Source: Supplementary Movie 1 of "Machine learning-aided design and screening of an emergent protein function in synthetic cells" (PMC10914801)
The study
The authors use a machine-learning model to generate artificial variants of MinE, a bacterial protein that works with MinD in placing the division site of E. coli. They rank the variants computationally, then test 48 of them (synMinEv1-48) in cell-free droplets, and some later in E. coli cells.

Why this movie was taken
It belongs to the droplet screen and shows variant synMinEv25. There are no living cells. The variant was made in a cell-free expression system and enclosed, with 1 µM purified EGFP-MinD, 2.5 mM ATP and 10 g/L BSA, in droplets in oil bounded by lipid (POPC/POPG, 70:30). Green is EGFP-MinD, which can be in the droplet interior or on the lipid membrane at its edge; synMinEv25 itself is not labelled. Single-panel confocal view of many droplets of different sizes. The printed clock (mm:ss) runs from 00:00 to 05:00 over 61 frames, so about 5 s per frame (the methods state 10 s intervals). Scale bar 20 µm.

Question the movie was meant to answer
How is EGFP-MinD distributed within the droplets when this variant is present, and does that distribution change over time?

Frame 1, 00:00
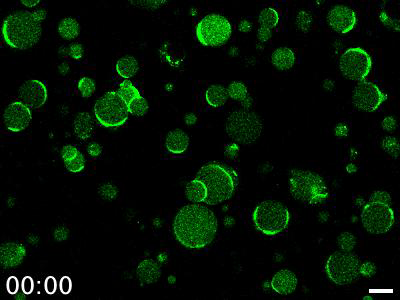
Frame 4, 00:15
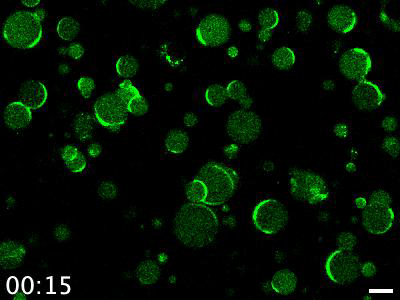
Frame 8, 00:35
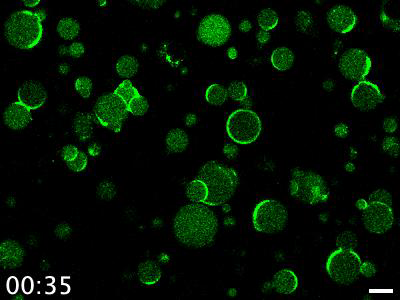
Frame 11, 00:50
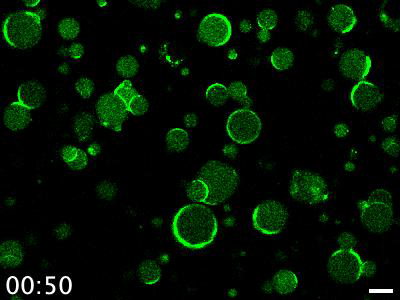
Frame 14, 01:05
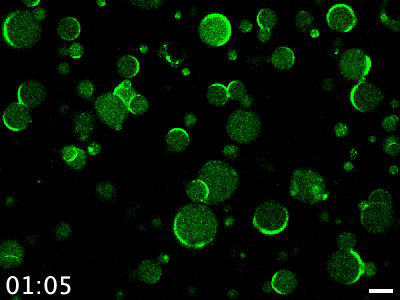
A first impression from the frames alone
One droplet slows progressively while others keep time. Frames: MinD occupied the top at about 00:50-01:20, then the bottom at about 01:30-02:10. After an even state it held the top and right flank from 02:30 to about 03:50, was even again near 04:00-04:20, and only then loaded the left side. Residence on one side therefore grew from about 30-40 s to about 80 s, and the loaded side turned away from the original top-bottom axis. The upper-left droplet kept its 35 s half-cycle throughout. Inference: this droplet may be losing ATP or active synMinEv25, or moving toward a slow circulating state, since the late crescent crept from the top toward the lower right. The conclusion that cycling does not slow holds for the large droplets followed, perhaps not for every small one.

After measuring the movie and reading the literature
One droplet's protein patch moved instead of slowing
In one of 18 measured droplets the bright MinD patch once stayed visible about twice as long as before, but it was sliding around the edge rather than resting, and the droplet's overall rhythm showed no clear slowing.

First, what cannot be settled: the movie is one confocal plane, 300 s long, with three complete episodes in this droplet. Whether the wave changed mode, or its axis is tilted, needs a z-stack; ATP was not measured.

The droplet, about 19 µm wide, is easy to measure. MinD sat at the bottom at the start, at the top from 50 to 85 s, at the bottom from 95 to 130 s, then formed one unbroken crescent from 150 to 235 s, and after a blank spell appeared on the left at 270 s. The first reader's times are broadly right: 40, 40 and 90 s.

Its description as slowing is not. During the long episode the crescent moved about 110°, from top through right to lower right. No one side was held for 80 s: the top was held for 40 then 45 s, the bottom for 40 then 27 s. Bottom or lower-right phases ended 111 and 108 s apart. The contrary measurement is the onsets, 98 then 124 s apart, so modest slowing is not excluded. Across 12 droplets, 8 had a longer last than first episode and 4 a shorter one, mostly by 30% or less.

Drift, focus and repeated frames do not account for the sweep, and the bright passing droplet came after it began. None of seven droplets with the inactive variant shows such asymmetry.

Why the crescent circulated is inferred. An index of circulation, checked on synthetic waves, rose from 0.4 to 0.7 and fell to 0.16. Similar rises occurred in 3 of 18 droplets, one of which touches a neighbour; another droplet went the opposite way. At the earlier hand-off the top patch faded as a separate bottom one appeared. This favours a brief shift from mixed to circulating motion, at about even odds. The main rival is a single tilted circulating wave throughout: the droplet already had part-circulating motion, and both passes ran top, right, bottom. Loss of ATP is unlikely but untested.

The source paper reports both wave types and 1-2 min periods and plots one alternating kymograph, without discussing switching. Standing-to-travelling change in droplets is known (PMC9177070), as are mode and direction changes in liposomes. What is left is one droplet, one sweep, with an artificial MinE. The finding is ordinary.

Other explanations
1. Geometry, about 38%: one unevenly circulating wave on a tilted, wandering axis throughout, crossing the plane at top, right and bottom and passing out of plane in the blank phases; no mode change. For: both complete passes run top-right-bottom and end 108 s apart; early H 0.4; interior does not brighten when the rim is blank (64.0 and 64.6 against 64.7 loaded). Against: faded and restarted signal at frames 18-19; the interior test is uninformative, being flat in the pulsing droplet too.

2. ATP or active synMinEv25 loss, about 5%, not tested directly. For: closed droplet, none stated to regenerate ATP; interior 67.6 to 61.8; last onset late; 8 of 12 last/first ratios above 1. Against: rim 82 to 85; off-intervals 111 and 108 s; most ratios 1.3 or less. The ATP-decline suggestion in PMC6823393 is for travelling to standing, the opposite direction, after more than 3 h.

3. Contact, focus or drift, about 4%. Against: intruder comes later, area steady. It could still affect the left-side axis after frame 55.

4. Random episode length, about 3%: cannot be excluded with three episodes, but does not explain the smooth sweep.

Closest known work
PMC9177070 (opened), nearest: droplet Min waves pass spontaneously from standing to travelling (about 70% at 1 µM MinE); travelling period 93 s vs standing 54 s; hysteresis. Same: compartment, both modes, direction. Differs: wild-type MinE and a change that lasts. The longer travelling period is not matched here, since the cycle stayed near 110 s. Left as new: only the artificial MinE and the transient character, in one droplet.
PMC6667215 (opened): both modes in droplets with BSA and ATP, wild-type MinE.
PMC6823393 (opened): liposomes with cell-free MinDE switch mode, reverse direction and change over time.
PMC13116265 (opened): period independent of diameter; travelling waves for over 10 h.
PMC5217063, PMC4923923 (not opened, abstracts): rotations and pole-to-pole in chambers; multistability in cells.

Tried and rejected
Slowing of the target: off-intervals 111 and 108 s, though onsets 98 and 124 s. Shared slowing: 12 dwell series, 8 above 1, 4 below, mostly 1.3 or less. Drift, focus, repeats, contact. Interior-rim exchange: inconclusive. A clean standing-to-travelling switch, my first reading at 70%: lowered because H was already 0.4 before the long sweep and fell to 0.16 after it. First montage crop missed the droplet.

